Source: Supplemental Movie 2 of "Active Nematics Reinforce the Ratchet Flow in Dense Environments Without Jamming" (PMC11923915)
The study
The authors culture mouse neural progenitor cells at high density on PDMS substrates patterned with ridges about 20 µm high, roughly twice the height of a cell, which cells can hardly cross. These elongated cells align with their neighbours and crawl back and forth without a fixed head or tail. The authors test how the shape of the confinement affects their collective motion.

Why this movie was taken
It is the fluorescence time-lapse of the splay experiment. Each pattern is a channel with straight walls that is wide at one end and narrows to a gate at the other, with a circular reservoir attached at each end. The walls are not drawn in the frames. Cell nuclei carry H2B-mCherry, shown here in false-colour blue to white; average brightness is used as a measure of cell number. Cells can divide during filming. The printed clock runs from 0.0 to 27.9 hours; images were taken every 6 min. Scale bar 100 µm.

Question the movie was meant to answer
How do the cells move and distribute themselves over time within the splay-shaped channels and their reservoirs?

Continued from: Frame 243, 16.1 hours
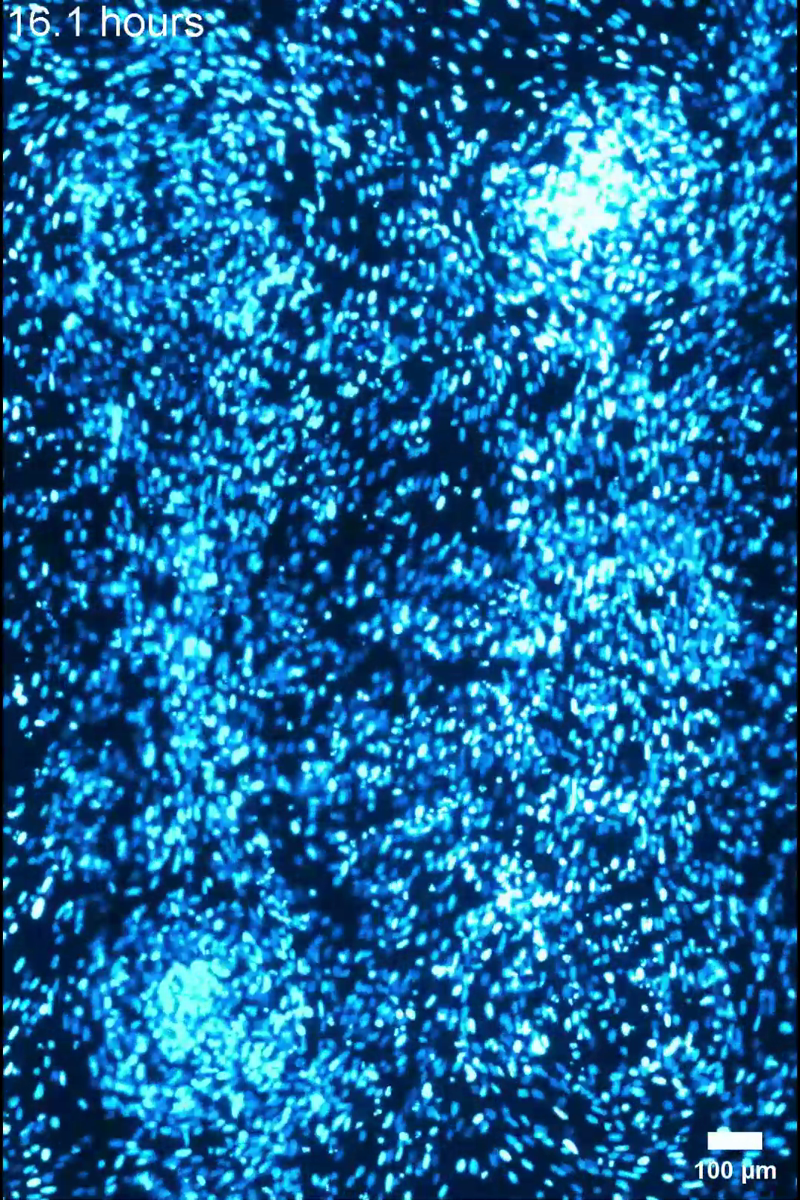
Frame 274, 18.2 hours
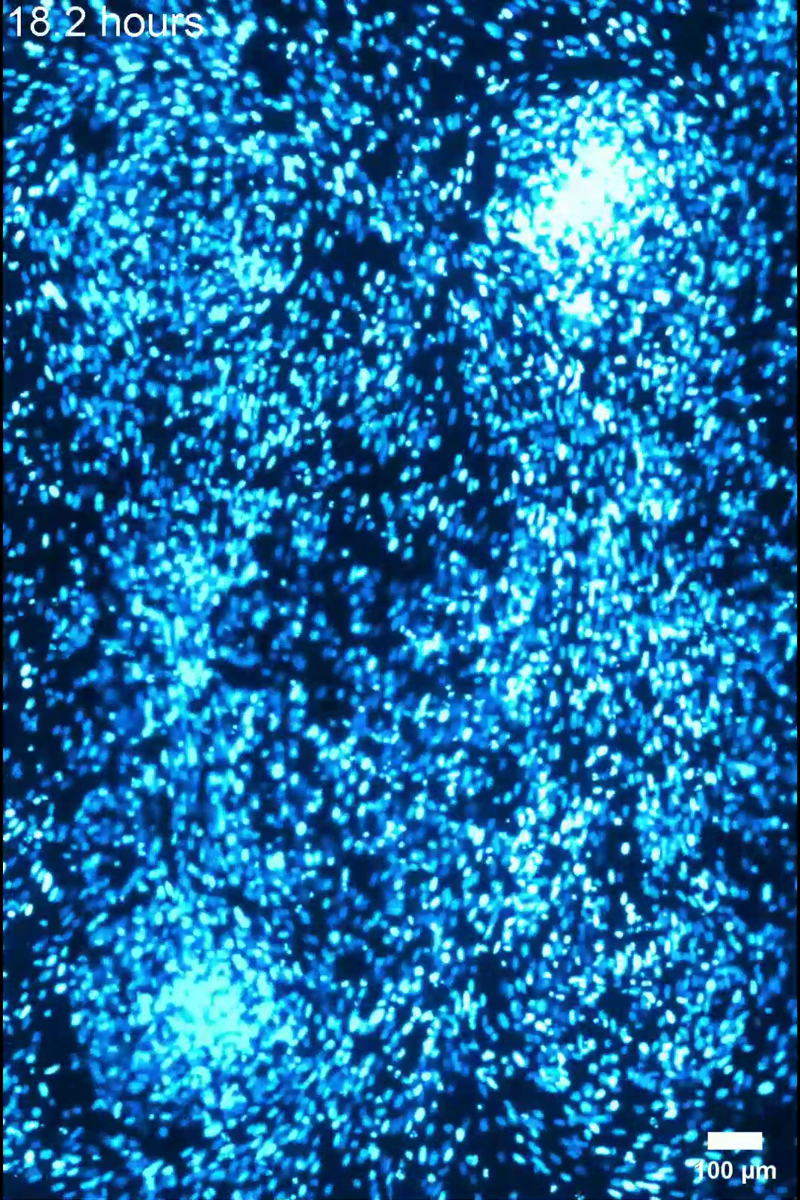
The progenitors in the neighbouring channel bunch on the approach to the gate, as expected where converging walls squeeze aligned cells together. Their long column shortens from about 16.4 hours into a compact spindle of lengthwise nuclei at 17.2 to 17.5 hours, still some 350 µm short of the gate. It then loosens, and by 18.2 hours it has become a funnel, broad toward the wide end and tapering to a point, with only thin lengthwise files continuing to the reservoir. That reservoir keeps its dense core throughout, while its surroundings become less sharply outlined.

In the first pattern, the core past the gate stays and becomes brighter and larger, extending toward the neck by 18.2 hours. Continued gathering there fits retention or net arrival, but overlapping nuclei, division and regrouping could contribute. The wide-end reservoir brightens by a similar fraction over these two hours, so growth of the whole population may account for much of the gain. Meanwhile the channel's nuclei spread into long parallel streams, and the cluster outside the wide-end ridge disperses, so it too was transient. The narrow-end cores are now outlasting the clumps elsewhere, which marks retention more clearly than its source.

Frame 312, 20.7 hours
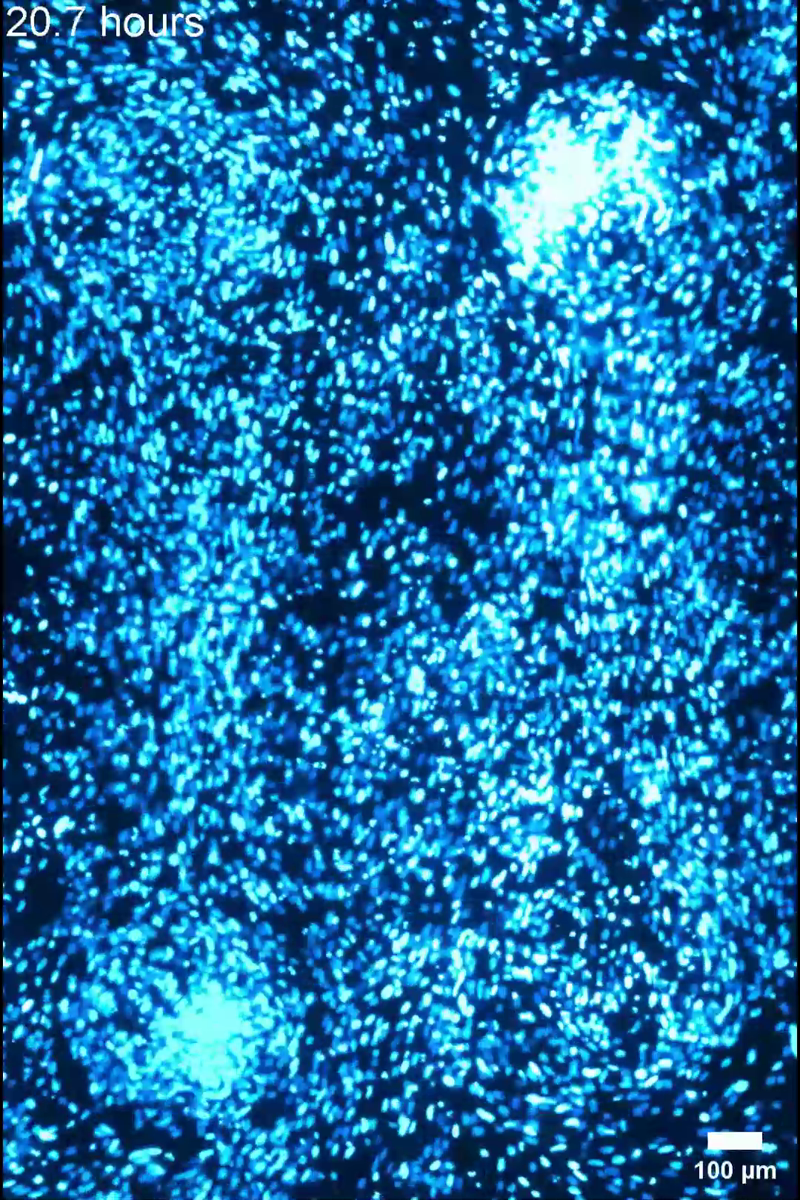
The progenitors packed past the gates become denser, while those in the channels spread into long aligned columns. In the first pattern, the core I saw reaching toward the neck at 18.2 hours expands across the narrow-end reservoir. From about 19.8 hours it stops sharply along the side facing the other pattern, where the ridge probably limits it, and by 20.7 hours it forms an oblique mass about 360 by 230 µm, with sparser cells toward the channel. Retention or arrivals would produce this, though division over hours may now contribute, and overlapping nuclei prevent counting. Below the gate, a bunch of bright nuclei that had sat in the upper channel moves away from the gate from about 18.5 hours and lengthens into a column, so not all traffic there heads for the reservoir.

In the neighbouring channel, the funnel breaks down into a lengthwise column extending nearer the gate, so the bunching there was temporary. Its lower reservoir keeps its compact core. The wide-end reservoirs form no comparable core, yet their mean brightness rises at least as fast as that of the narrow ends, where saturation now hides part of any gain. Narrow-end compaction is clear; further net transfer is not.

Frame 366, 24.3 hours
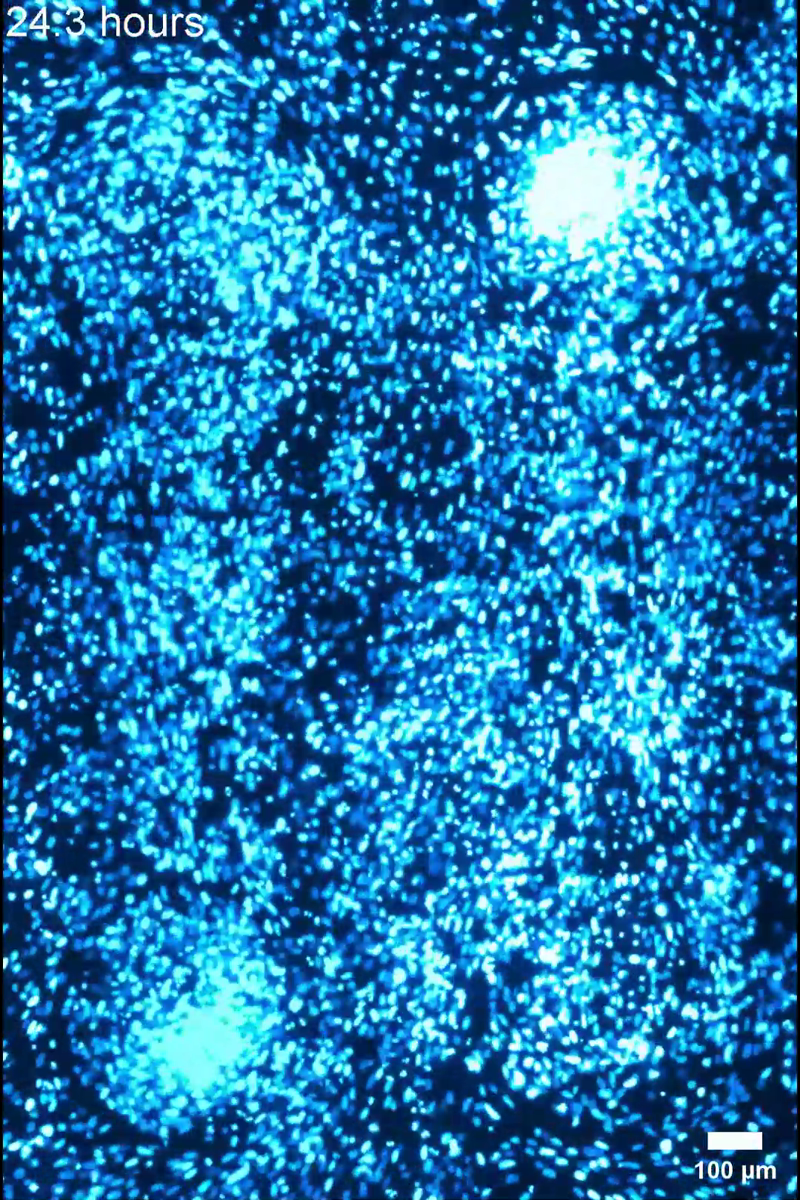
The progenitors past the first pattern's gate pull together into what is probably a multilayered mound. The oblique mass rounds up, from about 360 by 230 µm to about 260 by 225 µm, and withdraws from the ridge, while its core brightens and the surrounding ring dims; by 23.1 hours a compact core sits within a looser ring of separate nuclei and persists. Dimming ring and brightening core together point to cells gathering inward, more than to new arrivals. A dense stream appears in and beside the neck at about 21.3 to 22.5 hours, but some of its nuclei lie outside the ridge, and from about 22.5 hours bright cells edge from the reservoir into the neck, so it is not a clear inflow. In other neural progenitor cultures, cells pile up at +1/2 orientation defects, which rim alignment would favour in a disc; no defect is resolved here.

The neighbouring pattern's core also enlarges slightly, stretching obliquely toward the gate side. Its long channel column breaks into separate bunches from about 22.5 hours. Its wide-end reservoir grows denser near the channel mouth and brightens by about 12 percent, at least as fast as the saturated narrow end, so division and local crowding now matter as much as any transfer.

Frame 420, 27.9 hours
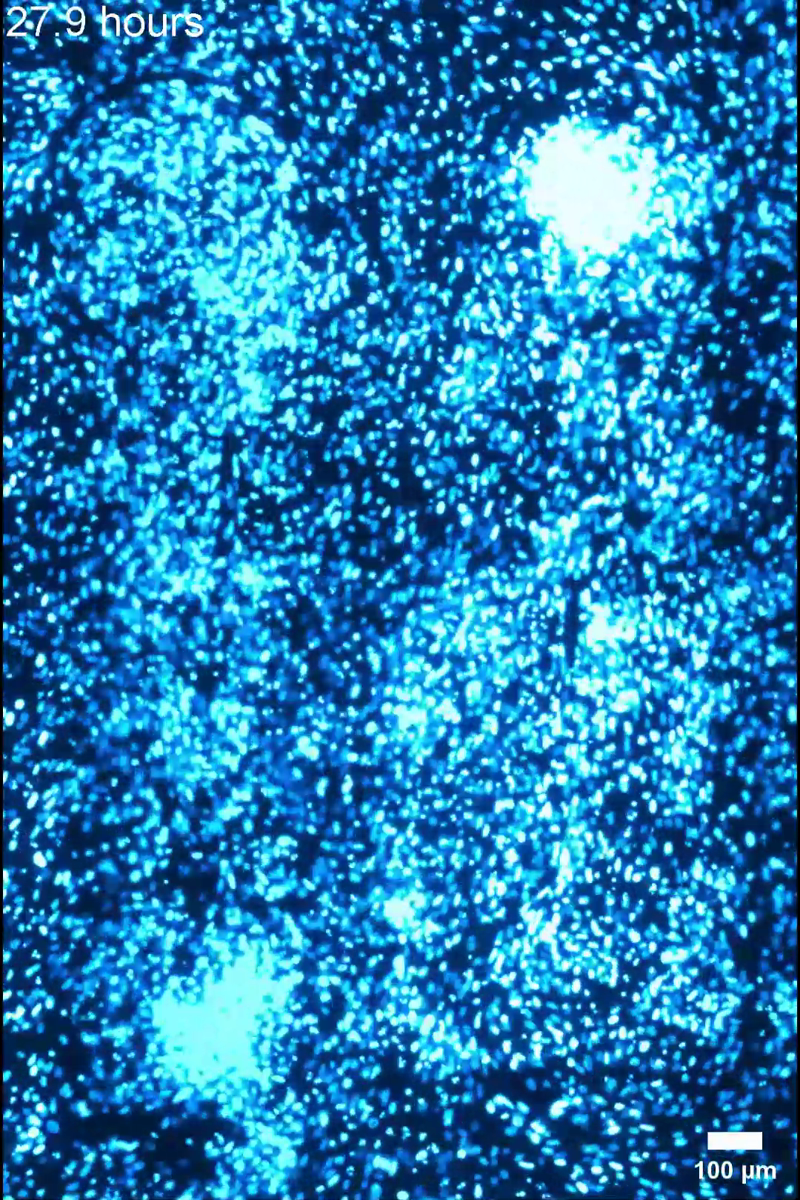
The progenitors past both gates finish the movie as compact, probably multilayered mounds, the lasting outcome amid channel clumps that keep forming and dissolving. In the first pattern, the mound widens from about 230 to 270 µm within a ring of separate nuclei that keeps its brightness, so arrivals, division or pile-up may feed it; saturation exaggerates its size and hides cell number. In the neighbouring pattern, the oblique core grows from about 210 to 245 µm, gains a sharper edge from about 26.1 hours and spreads toward the rim on the side facing the other pattern, with sparse ground opposite. Cell adhesion probably helps hold such mounds together once they form.

The wide-end reservoirs stay looser, but they are not left empty. One keeps scattered nuclei; the other has filled until its mean brightness nearly equals that of its narrow-end partner, with its densest cells toward the channel mouth. The channels remain populated, with bunches regrouping within an hour or so.

Because the tapers face opposite ways, a shared drift cannot explain both mounds. This fits some bias or retention toward the narrow ends, but division, local contraction and saturation mean the mounds show where cells pack, not how many were transferred.

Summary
Neural progenitors crawl back and forth along their own axes, and crowding and ridges align them. In a taper, wall-following cells must splay, and theory predicts that such an orientation gradient can bias this otherwise directionless motion. The two tapers face opposite ways, each with a gate only 25 to 30 µm wide, and both narrow-end reservoirs start fuller. For about the first 15 hours nuclei in each channel drift on average toward their own gate, roughly 3 to 15 µm/h, while ground midway between the patterns shows no net drift. The gates themselves pass cells both ways: in the neighbouring pattern cells enter until about 6.4 hours, leave until about 10.4 hours, then enter again until about 14.7 hours. In the first pattern the wide end dims by about a tenth between 5.4 and 9.4 hours as the narrow end brightens. Dense cores persist past both gates from about 16 hours, and by 27.9 hours each is a compact, probably multilayered mound. Nuclei also become denser across the field, including between patterns, so division probably adds cells throughout. The likely working is a weak bias toward the gates, reversible gate traffic, and clumping that holds cells once they crowd.

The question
The movie answers it partly. Cells align along the channels, drift toward the narrow ends and end up as a mound past each gate. The first pattern is the more persuasive: its narrow-to-wide brightness ratio rises from about 1.6 to 1.9 by 9.4 hours while its wide end loses brightness, which division cannot cause. It then stays near 1.85 until about 18 hours and eases to 1.7. In the neighbouring pattern the ratio swings with the gate traffic, from about 1.3 to 1.1 to 1.2, and ends near 1.0 because its wide end fills as well. Saturation of the mounds hides part of any late narrow-end gain, so these last ratios are lower limits. Opposite tapers argue against a shared drift, but strips just outside the walls also show drifts of up to about 19 µm/h, so drift alone does not prove a splay effect. Too few cells could be followed through the gates to count net transfer. In the authors' particle simulation of this layout (Supplemental Movie 3), cells also cross the gate both ways, yet the wide end empties severalfold, much further than here. Two patterns are few.

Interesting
1. *The cells gather away from much of the ridge.* By 27.9 hours the mounds are about 250 to 270 µm wide in reservoirs about 480 µm across. In the first pattern the core brightens as its ring dims between 20.7 and 24.3 hours, so cells are probably pulled inward by adhesion, contractility or orientation defects. I am confident of the compaction, but not of layering or mechanism. Confocal stacks, defect mapping, and N-cadherin or myosin inhibition would test this.

2. *Gate traffic alternates in direction.* At the neighbouring gate the average motion nearby switches between about 30 µm/h inward and 40 µm/h outward, in phases lasting a few hours. Files moving together along one axis, or pressure from the crowded side, could cause this. I am fairly sure of the alternation there and less sure at the first gate. Tracking sparsely labelled cells through gates of different widths would give flux in each direction.

3. *Nuclei become rounder and less aligned late on, even outside the mounds.* Among isolated nuclei between and around the patterns, median length-to-width ratio falls from about 1.6 to 1.45. Lengthwise order drops from about 0.75 to 0.3 in one channel and 0.7 to 0.5 in the other. The net drift in the channels fades over the same period, as expected if crowding erodes alignment and with it the bias. Blur and overlap could mimic part of this. Segmenting nuclei against local density, with and without a division blocker, would test it.

